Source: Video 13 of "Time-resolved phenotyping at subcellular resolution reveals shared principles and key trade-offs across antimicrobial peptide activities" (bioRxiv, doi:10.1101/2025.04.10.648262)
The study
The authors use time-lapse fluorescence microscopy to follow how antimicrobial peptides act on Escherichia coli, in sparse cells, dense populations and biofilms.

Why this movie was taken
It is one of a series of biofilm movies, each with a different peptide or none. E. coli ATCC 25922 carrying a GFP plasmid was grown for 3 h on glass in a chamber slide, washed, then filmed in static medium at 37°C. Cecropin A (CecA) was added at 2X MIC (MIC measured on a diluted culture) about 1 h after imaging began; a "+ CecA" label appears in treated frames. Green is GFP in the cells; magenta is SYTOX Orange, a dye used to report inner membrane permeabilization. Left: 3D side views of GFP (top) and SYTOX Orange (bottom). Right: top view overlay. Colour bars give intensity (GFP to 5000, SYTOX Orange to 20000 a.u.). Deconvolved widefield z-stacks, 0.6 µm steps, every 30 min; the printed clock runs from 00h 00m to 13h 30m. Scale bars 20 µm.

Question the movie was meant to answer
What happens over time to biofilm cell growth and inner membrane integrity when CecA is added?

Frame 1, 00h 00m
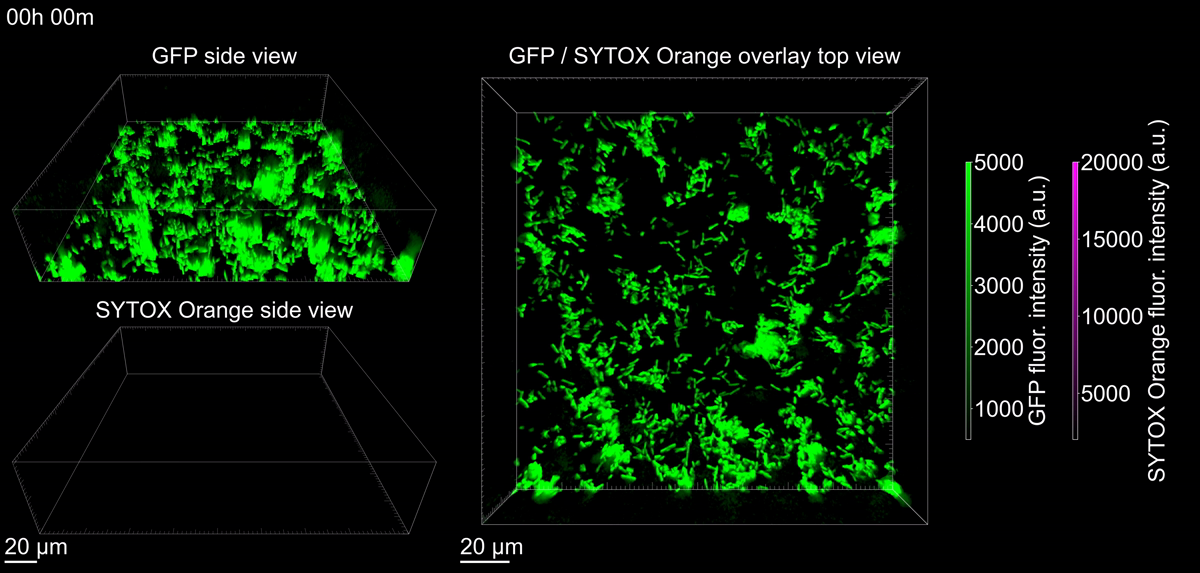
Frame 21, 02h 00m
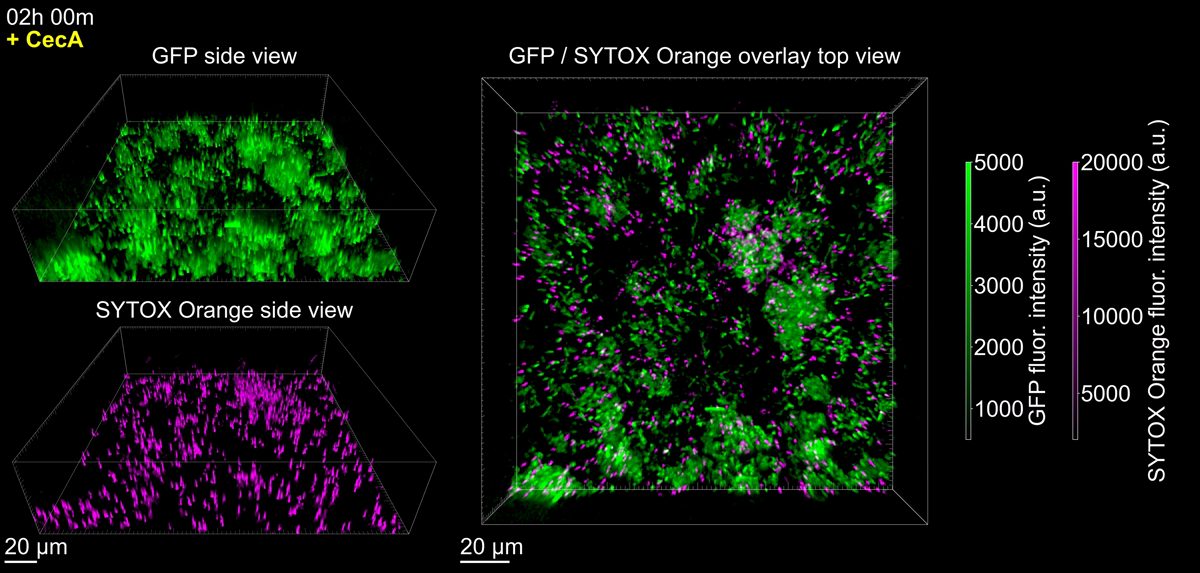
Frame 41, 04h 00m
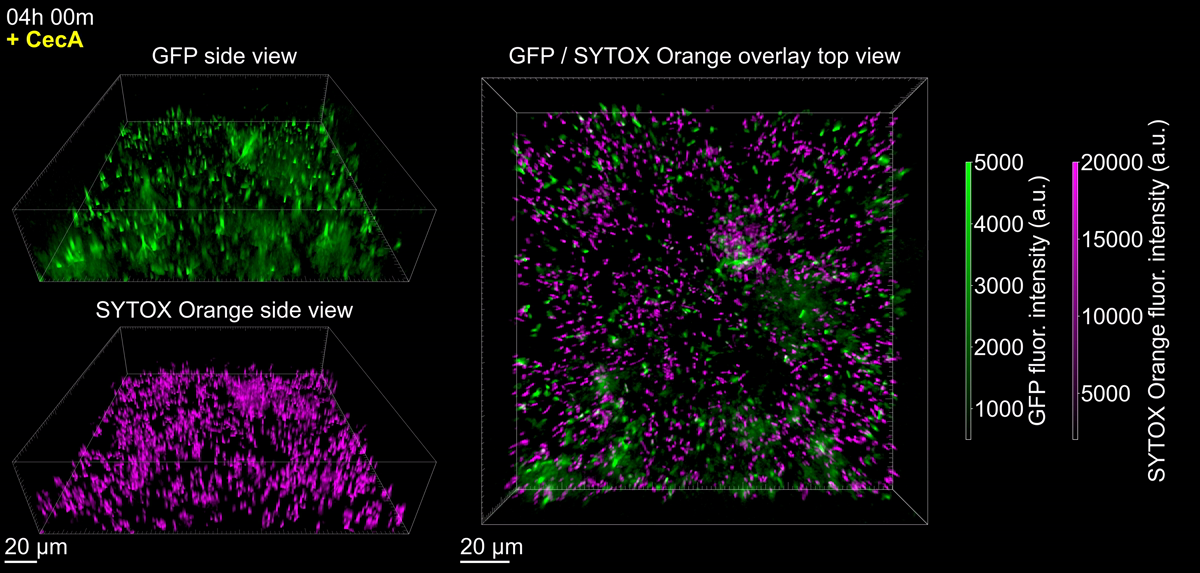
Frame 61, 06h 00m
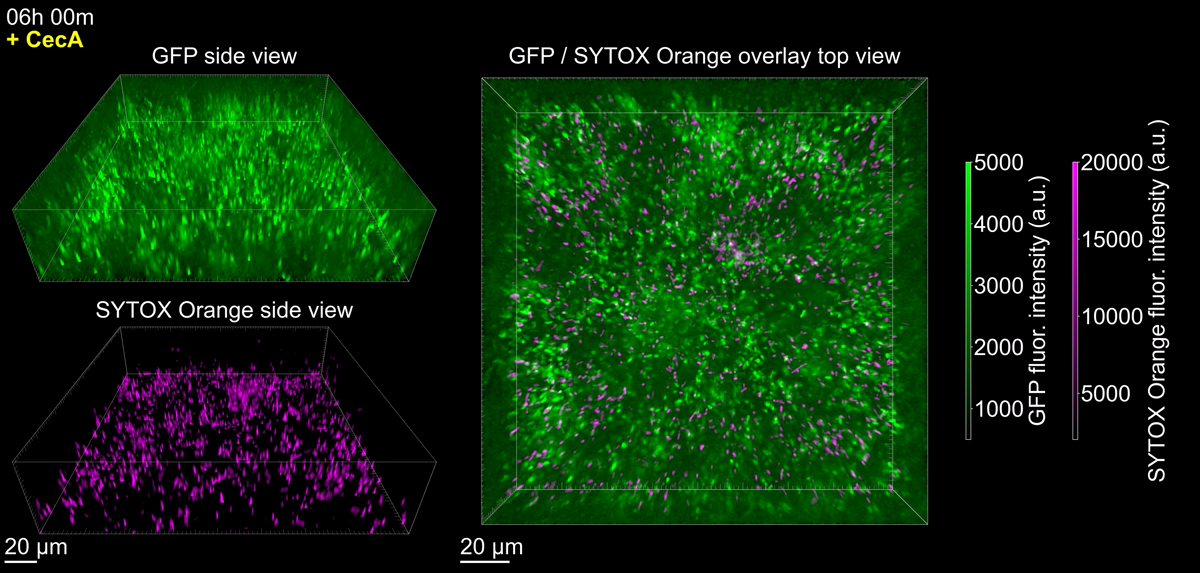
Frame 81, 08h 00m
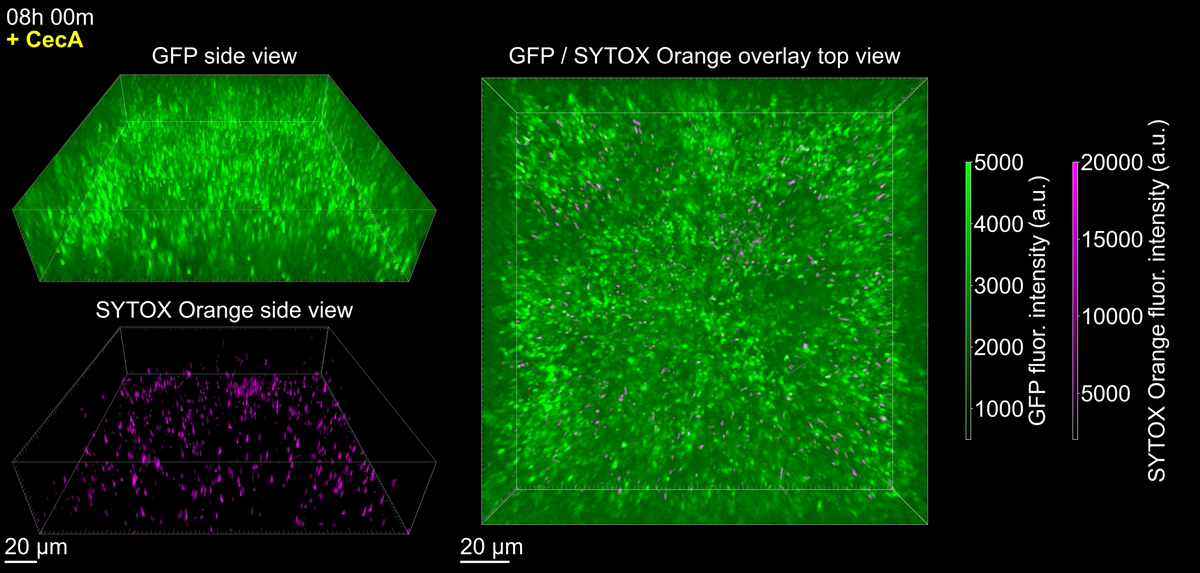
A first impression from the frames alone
Two touching clumps meet the same peptide with opposite staining outcomes. Seen: by 1.5 h a second clump lies against the central one. It becomes heavily SYTOX Orange-positive by 2-3 h, while the central clump stays almost dye-free through 4.5 h and loses GFP. They share medium and depth, so bulk peptide concentration alone does not explain the difference. Inference: the resident clump may be protected by matrix, a surface change or low metabolic activity, or its cells may hold too little accessible DNA to stain. The newcomer may have been exposed while floating, before it settled. Peptide-free clumps also dim, so the GFP loss is not evidence of death.

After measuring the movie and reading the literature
Late-landing bacterial clump arrives already stained by peptide
In one movie, a single bacterial clump that settled within half an hour of adding the peptide cecropin A was already about five times more stained for leaky membranes than the large clump near it, possibly because it met the peptide while still floating, but the cause was not tested.

The cause of this contrast was not tested: peptide was not imaged, the clump's origin lies outside the field, and there is one large event. What is seen is solid but narrow.

By 1.5 h, about 30 min after cecropin A, a new clump lies near a large resident of equal GFP brightness. It is already stained in its first frame: 40% of its projected area is SYTOX-positive, rising to 57% at 3 h. The resident stands at 8.5%, peaks at 16%, and falls to 4.6% at 4.5 h. The ratio holds at four thresholds and drift is below a pixel. The clumps are about 7 µm apart, not touching.

At 1.5 h the newcomer exceeds 18 of 18 other residents (2-14%), while the resident is ordinary and falls below its peers only later. Its GFP fades to haze, but so do clumps in the peptide-free movie.

My reading, at about 55%, is that the newcomer was afloat when the peptide entered and met it undepleted. Dotted dye trails in the first treated frame suggest stained particles drifting above the floor. A lobe first seen on the resident at 1.0 h, settled or grown, later stains near residents. The resident's rim leads its core at first. The authors show that the first permeabilized cells absorb class I peptides and shield others, as reported for LL-37 in E. coli (PMC6298785).

Several measurements go against it. The newcomer keeps gaining dye after landing. Of three post-peptide arrivals in this movie, one small one is unstained and another is stained at first (45%), then loses dye. Two residents reach 40-47% by 2.5 h, and the rim lead is gone by 3 h. Scattered cells on the floor reach 71% stained share by 3.5 h, so peptide kept acting there. A physiologically different newcomer (25%) is the main rival; it contains a bright filament not seen in the resident.

No clear repeat was found in five other movies. Arrivals there come with peptides that stain little, with no peptide, or, in Indo, were not detected, so this is no fair test.

The paper prints this field at 2 h in Fig. S9C without comment and notes that floating clusters deposit. I found no comparison of landed and resident clumps in limited searches. What remains is a single new instance of a known kind, and a caution that settled material may add to apparent biofilm staining.

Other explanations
1. Different physiology or matrix in the newcomer (looser, more permeable) or protection of residents: about 25%. For: it keeps staining after landing; it contains a bright filament not seen in the resident; the resident ends below all peers. Against: two residents stain 40-47%. Untested: no matrix stain in these wells.
2. Newcomer already damaged or torn loose by pipetting: about 10%. For: it appears just after liquid was added. Against: dye is near zero before CecA; 3 of 3 arrivals in the control are unstained (0-0.5%), but none was after an addition of peptide.
3. Resident permeabilized but with little stainable DNA: about 5% at 1.5-3 h. Against: it keeps GFP and fades as control clumps do, while CecA releases cytoplasmic reporters. Untested: no permeant DNA dye. Dye does fall from 16 to 4.6% later.
4. Display or optics: about 5%. Gamma 2 hides weak dye, projected area is not a per-cell fraction, and thick cores may be under-read. Against: the contrast holds at four thresholds in clumps of equal GFP.

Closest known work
Nearest: the source preprint itself (PMC13420454; opened by DOI). Same: class I peptides are depleted by the first permeabilized cells, and floating clusters land on biofilms. Differs: no comparison of landed with resident clumps. Left as new: one clump whose staining on arrival exceeds 18 of 18 residents.
PMC6298785, Snoussi et al. 2018 (opened in part): E. coli that absorb LL-37 spare others in the same medium; not biofilm clumps, different peptide.
PMC7016129 (opened in part): CecA acts on planktonic and biofilm uropathogenic E. coli; no settling clumps in the passages read.
PMC8388712 (abstract opening only): free-floating S. aureus aggregates seeding biofilms; no peptide contrast there.

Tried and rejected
Touching contact: rejected, 14 px gap. Resident uniquely protected at 1.5-2 h: rejected, it matches 18 other residents. Resident haze as peptide killing: rejected as evidence, same in control. Newness alone: weighed against by the 1.0 h lobe, not excluded, since the lobe may be growth. Threshold, drift and brightness artefacts do not explain the contrast. Size as sole cause: residents of similar or larger size (15, 16, 18, 19) are at 9-14% at 1.5 h against 40%. Every settled clump being stained: rejected, a 3.5 h arrival is 0%. Repeat in Indo: no arrival detected, untestable.

